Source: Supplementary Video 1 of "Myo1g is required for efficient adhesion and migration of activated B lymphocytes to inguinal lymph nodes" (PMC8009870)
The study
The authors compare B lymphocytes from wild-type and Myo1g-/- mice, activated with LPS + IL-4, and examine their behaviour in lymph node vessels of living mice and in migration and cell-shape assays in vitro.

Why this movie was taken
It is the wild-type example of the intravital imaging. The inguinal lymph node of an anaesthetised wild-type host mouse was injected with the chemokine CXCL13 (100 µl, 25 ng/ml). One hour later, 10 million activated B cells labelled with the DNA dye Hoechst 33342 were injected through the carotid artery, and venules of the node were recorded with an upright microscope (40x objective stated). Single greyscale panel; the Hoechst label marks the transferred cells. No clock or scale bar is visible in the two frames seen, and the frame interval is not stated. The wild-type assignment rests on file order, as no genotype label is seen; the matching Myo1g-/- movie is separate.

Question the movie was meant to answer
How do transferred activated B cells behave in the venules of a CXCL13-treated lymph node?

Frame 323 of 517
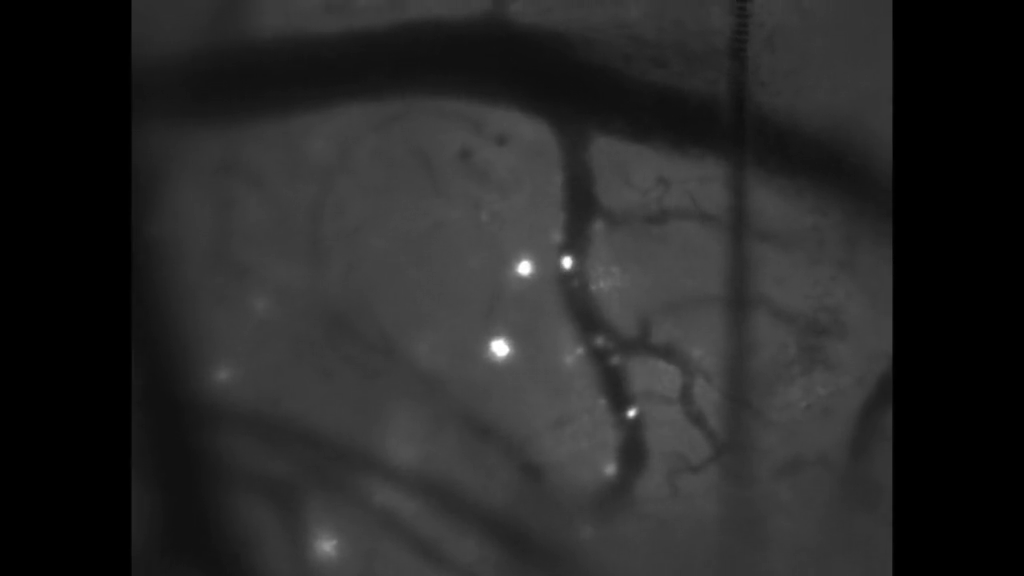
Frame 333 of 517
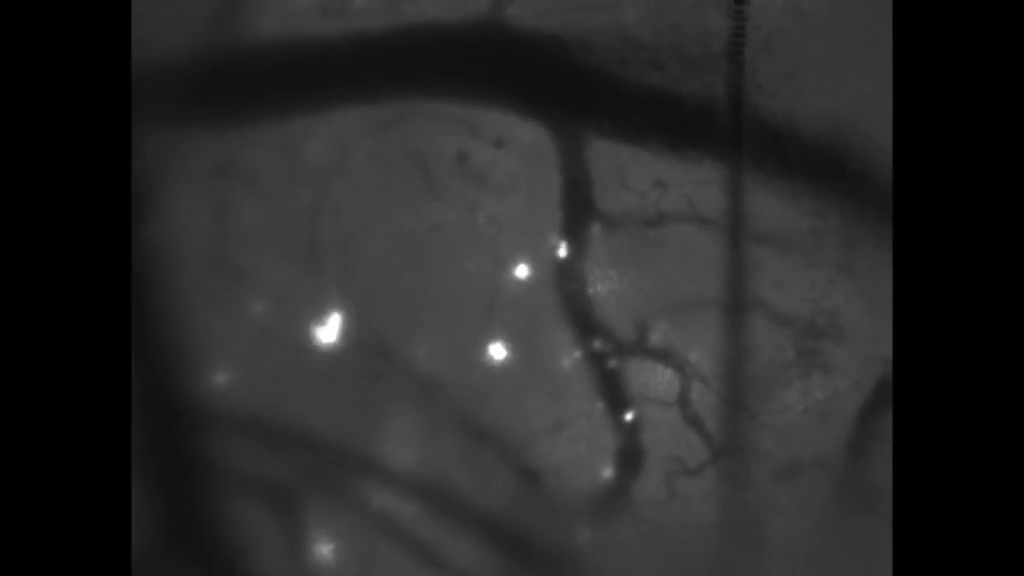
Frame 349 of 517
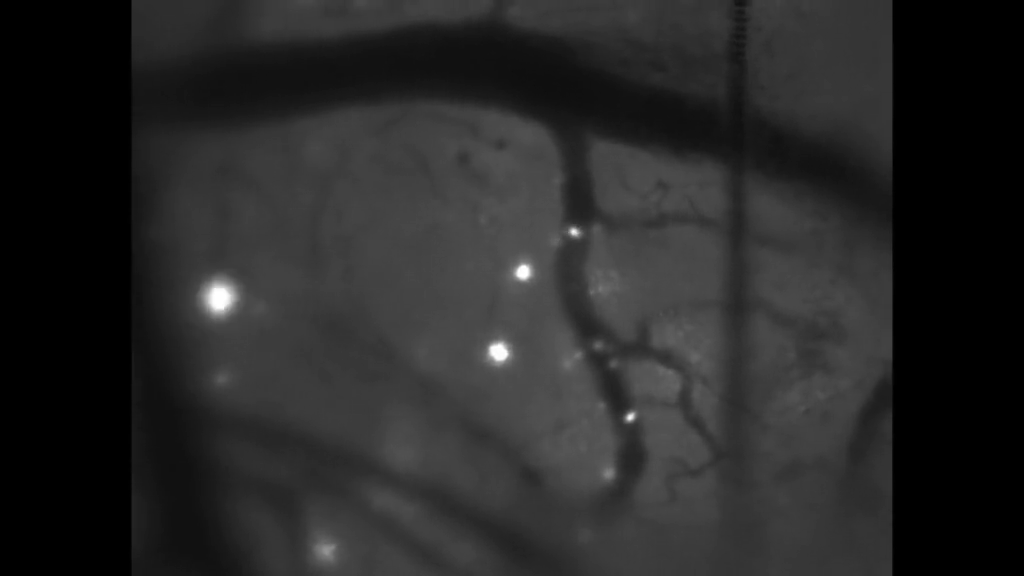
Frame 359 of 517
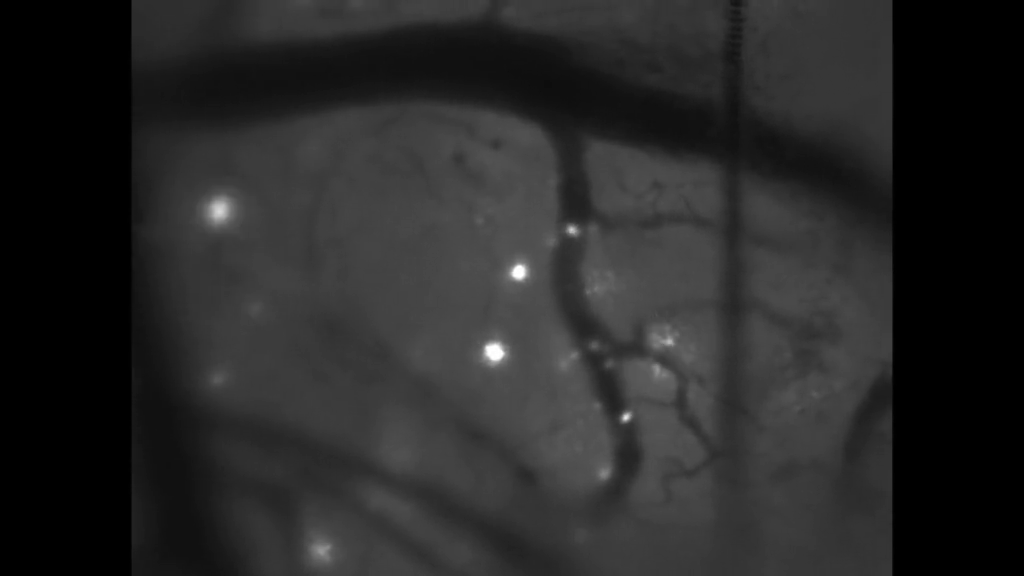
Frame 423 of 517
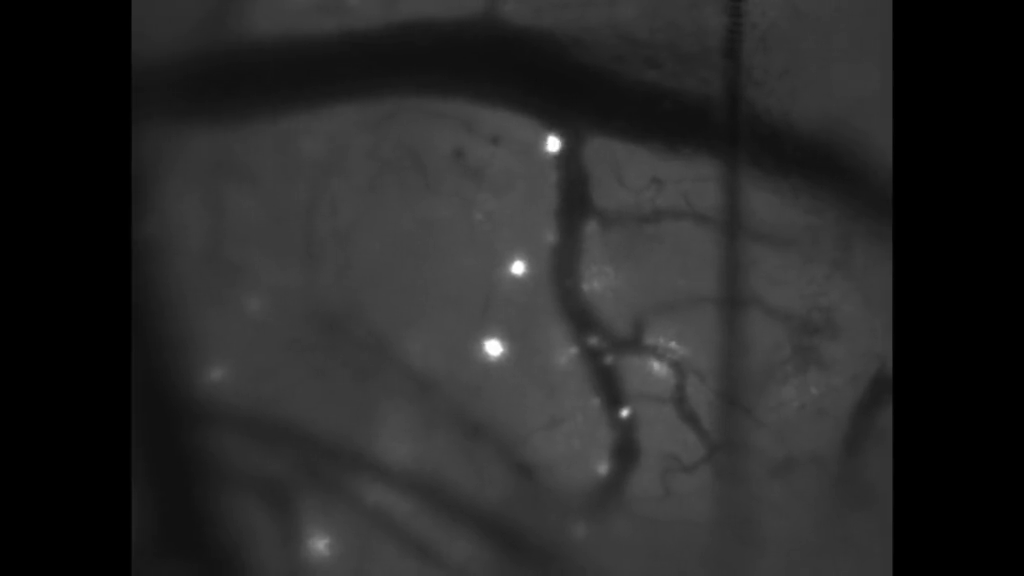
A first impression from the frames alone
A long-arrested B cell releases, then moves in runs and pauses along the wall back to the trunk, while its immediate neighbour stays. Seen: one of the two strongly labelled cells is missing from its site at 308, and a bright cell lies farther along the wall. It advances at 322-337, barely moves at the upper tributary's mouth (349-366), and resumes to reach the trunk corner by 423-425. The site is clear at 439. The neighbour holds through 513. Established: lymphocyte arrest depends on integrins and can reverse. Inference: arrest duration varies within one vessel segment, and detachment gives repeated re-adhesion rather than immediate wash-out. The pause coincides with a branch mouth, where local flow or ligand could differ. A different cell arriving as the first left remains possible.

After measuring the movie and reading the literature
A long-stuck B cell lets go, perhaps re-attaches
In one mouse lymph node vessel, one of two brightly labelled immune cells stuck to the wall drew in a part that lay beyond the vessel edge and left its site, and in the next image a bright cell that is probably, but not provably, the same one was creeping along the wall farther on towards the larger vein.

B lymphocytes entering a lymph node roll along venules, stop firmly and then cross the wall. Here one wild-type cell's stop was not final. The key link, that the cell which left is the cell seen moving next, cannot be tested: the file is about 103 images, each repeated about five times, with none between 303 and 308 and no stated interval.

What is seen: one of two strongly labelled stuck cells sat at the left wall of the lower venule for the first 290 frames, drifting about 10 px. By 298 it had moved another 6 px and was rounding up; at 308 its place was empty. Its neighbour stayed. At 308 a bright cell is on the same wall, 107 px farther on. It advances unevenly, with two slow phases, one of them beside the upper tributary mouth, then rounds the corner and leaves along the trunk wall at 428-433.

For one cell: it is the only bright arrival on the main venule wall in about 102 intervals, and release had begun before any bright newcomer was visible. Against: flux more than doubles at the handover, although the mover's own flux varies as widely, and two of two bright tributary cells vanished between images without being seen again on the main wall, so unseen transits happen. I put release and re-adhesion of the same cell at about 75%. A branch-mouth cause is not supported by one of two slow phases in one cell.

For the first hundred frames the released cell had a lobe beyond the vessel edge: 12 px outward 41-56 grey levels against 4-10 inward. It was largely gone by 213. The neighbour has no such lobe. This might be an abandoned wall crossing, at about 20%; but the body also moved out to the wall as the lobe shrank, and a flat image cannot place the lobe in depth.

In the Myo1g-/- movie none of four strongly labelled stuck cells let go. One release in one field allows no genotype comparison and no statement about B cells in general.

The paper's Figure 1 counts slow rolling, adhesion and extravasation, and Figure 6 draws a forward sequence; neither follows a stuck cell's fate. Short, reversible arrest is a recognised class in flow assays, and a stick over 30 s is the usual definition in node venules. What remains is one example of known behaviour. Timed imaging of many stuck cells in three dimensions, with the wall marked, would test the rest.

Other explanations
1) A different cell arrived as the arrested one washed away, about 20%, including an incoming cell knocking it off. For: unsampled handover; 2 of 2 tributary cells pass on unseen; mover brighter at 308. Against: coincidence in one interval of about 102, no bright newcomer upstream at 298 or 303, and release already under way at 298. 2) The cell crossed the wall or left focus and the mover is unrelated, about 3%. Against: no new cell in tissue beside the site. 3) Drift, focus or splice artefact, about 2%. Against: registered images, neighbour and static spots stay put and in focus. For the pauses: (a) variable bonds or patchy ligand; (b) movement in depth as it crosses the lumen, since it dims at 373-393; (c) altered flow at the branch. Not separable with one track.

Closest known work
Nearest: PMC4686857 (passages opened): lymphocytes under flow classed by dwell as rolling, transient adhesion (0.5-10 s) or stable arrest (over 10 s), so reversible arrest is a recognised class; T cells and cell lines in flow chambers. PMC7417590 (passages opened): B cells in inguinal node venules by intravital imaging, sticking defined as immobile over 30 s; later release not described in passages read. PMC9715433 (passages opened): B and T cells cross the venule wall stepwise at hot spots; no retreat in passages read. PMC6581778 (passages opened): adhesion, crawling and crossing in node venules; no retreat in passages read. PMC8284598 (search abstract only): neutrophils going back through the wall in aged inflamed tissue. Left as new: only one in vivo example in an activated B cell, with an outward lobe lost before release.

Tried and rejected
Intermediate images between 303 and 308: none, repeats only. Brightness matching: flux varies more than twofold within the mover's own track, so uninformative. Outward lobe as a fixed spot: mostly rejected, contrast there drops from 45 to 15 when the cell moves (293 to 298), leaving a faint spot. Lobe as blur: rejected, inward side and neighbour lack it. Earlier estimate of about 1% for coincidence was too tight; widened to about 3% and same-cell probability lowered from 80% to 75% after counting 2 of 2 unseen tributary transits. First kymograph gave no output; rerun at a check. Video 2 loses focus near 303-320, so brief absences there were not counted.

